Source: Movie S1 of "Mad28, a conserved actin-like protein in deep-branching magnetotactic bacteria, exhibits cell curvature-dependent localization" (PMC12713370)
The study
Magnetosomes are bacterial organelles that each hold a magnetic crystal. Some magnetotactic bacteria, including Solidesulfovibrio magneticus RS-1, encode two actin-like proteins, MamK and Mad28. The authors ask whether the two have the same or different roles in magnetosome positioning, partly by expressing each in another species, Magnetospirillum magneticum AMB-1, that lacks its own mamK gene.

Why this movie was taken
It is one of the live-cell tests in this foreign host. The cells are AMB-1 ΔmamK expressing MamK from RS-1 together with MamC-GFP, which labels magnetosomes (green). Three panels, i to iii, appear to be separate example cells of this same strain; the caption does not explain them. Only fluorescence is shown, so cell outlines are not drawn. Imaging was by laser microscopy at an inclined angle (HILO), one image per minute, with a printed clock from 00:00 to 14:00 (min:s). The length of the white scale bar is not stated for the movie (1 µm in the related figure).

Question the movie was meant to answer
How do the GFP-labelled magnetosomes behave over time in ΔmamK cells that express RS-1 MamK?

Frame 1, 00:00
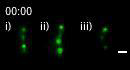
Magnetosomes in AMB-1 are pockets of inner membrane, each about 50 nm across, in which the cell grows a magnetite crystal. Lined up along the cell, their moments add into a compass needle that turns the swimming bacterium along Earth's field. From other work, AMB-1's own MamK forms filaments whose ATPase activity is needed to keep magnetosomes still; without MamK, most cells have scattered magnetosomes that wander within minutes (PMC5550748). Here RS-1 MamK is the replacement, so the test is whether a distant homologue, which normally works alongside Mad28, can engage AMB-1 magnetosomes and either hold or move them. MamC-GFP sits in the magnetosome membrane, so it reports the organelles, while the MamK filaments themselves are unseen.

At the start, all three cells carry their magnetosomes in about three separate groups strung along what is probably the long axis. Gaps alone say little about the replacement, because wild-type AMB-1 also builds a chain with gaps (PMC9512821). Each group is blurred to roughly half the scale bar, so it could hold several magnetosomes. Cell ii has three strong groups, while cells i and iii each have one dominant group and weaker ones, suggesting uneven sharing of magnetosomes or of MamC-GFP. Fainter signal bridges some groups in i and ii, possibly sparse magnetosomes. A still frame cannot tell anchored groups from moving ones; their positions over the coming minutes will.

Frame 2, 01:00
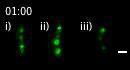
The magnetosome groups hold their places within each cell over this first minute. All three cells shift sideways together by about a quarter of the scale bar, which is drift of the field rather than transport. Once that shift is discounted, the three MamC-GFP groups in each cell keep their order and nearly the same spacing, and the dominant group in cells i and iii stays dominant. The slight changes in spot shape in cell ii, and in the faint signal between groups, are too small to count as magnetosomes moving, splitting or merging.

This is what anchored organelles would look like, and RS-1 MamK filaments may be doing the holding. Magnetic attraction between crystals could keep a group together, but would not by itself fix one group relative to another. Connection to the inner membrane is a weaker candidate, since magnetosomes in AMB-1 cells lacking MamK wander at rates close to simple diffusion (PMC5550748). Even there a single one-minute step can be small, so one interval is too short to decide.

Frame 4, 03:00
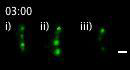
The magnetosome groups still keep their arrangement within each cell, so three minutes in there is no sign of wandering. The clearest movement is in cell i, between 02:00 and 03:00: its whole row of MamC-GFP groups slides mostly lengthwise by about a sixth of the scale bar, with the distance between its end groups unchanged. Cell ii's row slips about a tenth of the bar obliquely, the opposite way along its length, while cell iii's stays still. One shift common to all three cannot explain this. Either the cells slipped on their support or, if the panels were cropped from separate or rotated fields, each drifted its own way; without outlines, a row sliding as one unit inside a still cell cannot be excluded.

Independently diffusing groups should change their spacing, and these barely do. The largest change is in cell iii, whose faint far group has settled slightly farther from the dominant one than at the start, by less than a tenth of the bar. That strengthens the case for magnetosomes being held in place, and RS-1 MamK remains a plausible anchor. The weaker groups in cell iii vary in brightness by about a tenth, too little to read as loss of magnetosomes.

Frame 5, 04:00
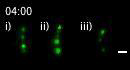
Magnetosome groups in all three cells are still locked in place relative to one another. Each row of MamC-GFP groups moves lengthwise by about a seventh of the scale bar, cells i and iii one way and cell ii the other, and cell i's row moves about as far sideways as well. Yet the spacing within each row changes by less than a tenth of the bar. Even the faint signal beyond cell i's dominant group travels with its neighbours. Independent diffusion or transport of single groups would alter those gaps, so whole-cell or stage movement is more likely.

The weak groups in cell iii persist at about their earlier strength, so no magnetosomes have visibly been lost. The result fits RS-1 MamK holding AMB-1 magnetosomes in place. This movie has no cell lacking any MamK, but in other work such AMB-1 cells, filmed the same way, mostly had wandering magnetosomes (PMC5550748). Whatever membrane connection remains in those cells is evidently not enough on its own.

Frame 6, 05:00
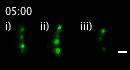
The magnetosome groups remain fixed relative to one another at five minutes. Cell i's whole row, including the faint signal beyond its dominant group, shifts sideways by about a tenth of the scale bar. Cell iii's row moves a similar distance, mainly lengthwise, while cell ii's barely moves. Within each cell the gaps between MamC-GFP groups stay almost the same, so this is probably cells or fields shifting. A small roll of cell i could also carry a row near its membrane sideways.

Lasting order says something about the hold. In AMB-1 without MamK, foci diffuse at about 0.02 µm²/min when bright and 0.1 µm²/min when faint (PMC5550748). Over five minutes that would carry them roughly 0.4 to 1 µm along the cell, about half to one scale bar if the bar is 1 µm. Here the gaps have changed by about a tenth of the bar or less, including those of the faint groups, so the groups are tethered or strongly confined. RS-1 MamK could do this even if its filaments turn over, provided enough contacts persist. One image per minute would miss brief excursions that return.

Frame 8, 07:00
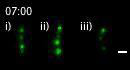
Halfway through the movie, the magnetosomes are still held in the same separate groups. The arrangement is nearly still until 06:00; then cells i and ii shift slightly one way along their length and cell iii the other. The gaps between MamC-GFP groups change by less than about a tenth of the scale bar, too little to tell from spot flicker, so cell or field movement remains the likely cause. The dominant groups in cells i and iii change shape slightly, but nothing separates or joins.

In a related species, M. gryphiswaldense, magnetosome chains are carried from the new pole toward midcell, probably by treadmilling MamK filaments (PMC5059902). Wild-type AMB-1 behaves differently: its magnetosomes stay in static, separate spots, and the proteins McaA and McaB help keep its chain fragmented (PMC9512821). The still, gapped rows here therefore resemble the normal host state, and the absence of gathering is not by itself a shortcoming of RS-1 MamK. If it is engaged, RS-1 MamK looks like an anchor rather than a transporter on this timescale, although slow transport could still be missed in seven minutes.

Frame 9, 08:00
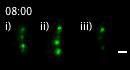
The magnetosome groups stay in register for another minute, with no group moving on its own. The rows in cells i and iii each shift by about an eighth of the scale bar, obliquely and in opposite sideways directions, while cell ii's stays put. The distance between the end groups in each cell is essentially unchanged, so the hold on the organelles survives these small displacements, which probably come from the cell or field.

The MamC-GFP signal weakens by about a fifth to a quarter in cell i's end group farthest from its dominant one and in cell iii's far group, yet both remain in place. Cell i's group was about as dim at 04:00 and 05:00 and brightened in between, so bleaching is a poor explanation. A slight tilt or roll of the cell within the thin HILO illumination, or a small focus change, would dim some groups and could also shift the row sideways. Magnetosomes leaving a group is less likely, since no signal appears elsewhere to account for them.

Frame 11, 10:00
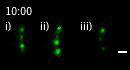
The magnetosome groups keep their places through ten minutes, and the groups that dimmed at 08:00 have recovered. By 09:00 MamC-GFP is stronger again in cell i's end group and in cell iii's far minor group, and both hold that gain at 10:00. Bleaching would not reverse and lost magnetosomes would hardly return to the same spot, so a change in focus or cell tilt now looks the better explanation.

Cells i and iii both slide lengthwise at 09:00 and then move partly or wholly back, while the distance between their end groups stays nearly constant. Back-and-forth motion of a whole row suggests cell or field movement rather than directed transport.

In cell ii, the end group farthest from the other two looks slightly drawn out toward them at 10:00. The signal just beyond it is no stronger than in earlier minutes and its distance from the middle group is unchanged. This is therefore poor evidence for magnetosomes spreading out of the group; tilt or image compression could redraw its outline.

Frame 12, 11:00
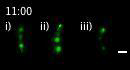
The magnetosomes in cell ii make their largest lengthwise move so far, and they make it together: the two neighbouring groups travel about three tenths of the scale bar and the far end group almost as far, about a quarter. The gap between the far and middle groups shortens by only about a twentieth of the bar, which is within the scatter of earlier minutes. A row that slides this far with its spacing kept is what a moving cell or field would give, and it shows how firmly the groups are held relative to one another.

The far end group now appears as an oblique streak. Its detail is finer than the microscope could resolve and the other groups show nothing like it, so image compression probably shaped it. Magnetosomes strung along a short filament are possible but not shown. Nothing detaches from the group.

Cell i's row shifts sideways together and cell iii's hardly moves, so the magnetosomes remain held in both.

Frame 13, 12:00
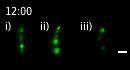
The magnetosomes in cell ii move together again, by about a quarter of the scale bar obliquely to the row, reversing most of the lengthwise slide of the previous minute. The far end group travels slightly farther than the others and now lies nearest to the middle group of any time so far, about a tenth of the bar closer than at 10:00. Its MamC-GFP signal is also the weakest yet, about a quarter below its usual level, while the other two groups keep theirs. A small tilt or bend at that end of the cell would explain both, since it foreshortens the gap and takes the group partly out of the thin illumination. A short slide of this group toward its neighbour remains possible, but one step of this size is not transport.

The end group is still an oblique streak, with faint broken signal between it and the middle group. That signal is no stronger than in earlier minutes, so it gives no sign of magnetosomes leaving the group.

Cell i's groups shift slightly together and cell iii's barely move. Holding therefore survives repeated displacement of the row.

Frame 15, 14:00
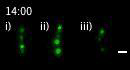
The magnetosomes finish the fourteen minutes in the same groups and order they began in, so none has been carried along its cell or gathered into a single chain. Cell i's row drifts only slightly. Cell ii's shifts sideways by about an eighth of the scale bar. Cell iii's swings sideways by about a seventh of the bar at 13:00, then moves obliquely by a quarter by 14:00, with its groups staying together.

In cell ii, the far end group recovers its brightness and its usual distance from the middle group over these two minutes, and it is compact again by 14:00. The approach and dimming were therefore reversible, as a passing tilt or bend of the cell would be, and not the start of transport. The streak went with them, so it is no evidence for magnetosomes strung on a filament.

Overall, magnetosome positioning is static here, as in wild-type AMB-1 and unlike most cells lacking MamK in other work (PMC5550748). That fits RS-1 MamK anchoring AMB-1 magnetosomes, although matched ΔmamK cells from the same experiment would be needed to prove it.

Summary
Magnetosomes are inner-membrane pockets that each grow a magnetite crystal; a line of them turns the swimming cell along a magnetic field. From other work, AMB-1's own MamK needs its ATPase activity to keep magnetosomes in place (PMC5550748). Here RS-1 MamK substitutes for it, unseen, while MamC-GFP reports the organelles.

At 00:00 each cell holds about three main magnetosome groups, with gaps or faint signal between them. The same groups, in the same order, are present at 04:00, 07:00, 11:00 and 14:00. Whole rows shift repeatedly, by up to about three tenths of the scale bar in a minute, but spacing within them changes by only about a tenth of the bar, so cells or fields probably moved rather than individual organelles. MamC-GFP shows no steady bleaching; weak groups in cells i and iii dimmed at 08:00 and recovered by 09:00, probably through tilt or focus. In cell ii the far end group came about a tenth of the bar closer to its neighbour by 12:00 and dimmed by about a quarter, then regained distance and brightness by 14:00, as a passing tilt or bend of the cell would give. Its streak-like outline at 11:00 and 12:00 is probably image compression. No group visibly split, merged or travelled along its cell.

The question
In these ΔmamK cells expressing RS-1 MamK, the labelled magnetosomes are essentially static for fourteen minutes. The clearest evidence is 00:00 against 14:00: the distance between end groups is the same within about a twentieth of the scale bar in all three cells. Frames at 04:00 and 07:00 show the same order.

The movie answers clearly how the groups behave in these three cells. It answers only partly what RS-1 MamK does, because no cells without MamK are shown. Two comparisons favour anchoring. In published ΔmamK cells imaged the same way, about 70% had moving magnetosomes, and foci diffused at 0.02 to 0.1 µm²/min (PMC5550748), enough to travel roughly 0.7 to 1.7 µm in fourteen minutes. In this study's companion movie of the same host expressing RS-1 Mad28, groups in two of the three cells visibly change position or shape between frames, although one bright group stays put. Membrane attachment or magnetic attraction alone is thus a poor explanation, though a minority of ΔmamK cells are static too, and three chosen cells cannot give a frequency. Exchange within a group, brief excursions or slow transport could be missed.

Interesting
1. RS-1 MamK may restore the host's own pattern. Gaps persist from 00:00 to 14:00, and wild-type AMB-1 also keeps static magnetosomes in a gapped chain, set by McaA and McaB acting with MamK (PMC9512821). RS-1 MamK might anchor magnetosomes at sites those proteins choose. I am confident of the gaps, unsure of the cause. Expressing RS-1 MamK in cells that also lack McaA and McaB, beside an ATPase-dead version, would test this. AMB-1 also has a second MamK-like protein that probably forms filaments in ΔmamK cells (PMC2818848), so it should be deleted as well.

2. The middle group in cells ii and iii sits a fifth to a third of the scale bar to one side of a line between the end groups throughout. The row may follow the curved membrane of a spiral cell; McaA marks the positively curved membrane in AMB-1 (PMC9512821). Confidence is high for the offset and low for the cause. A membrane dye with three-dimensional imaging, or cryo-electron tomography, would show the path.

3. Weak signal recurs between groups in cell ii, near the middle group, and beyond cell i's dominant group. It could be sparse or immature magnetosomes held along the same track, or MamC-GFP in plain membrane. Confidence is low, partly because the signal beyond cell i's group changes with the row's position in the image, as compression would cause. Correlative tomography would identify it, and bleaching one group would reveal exchange.

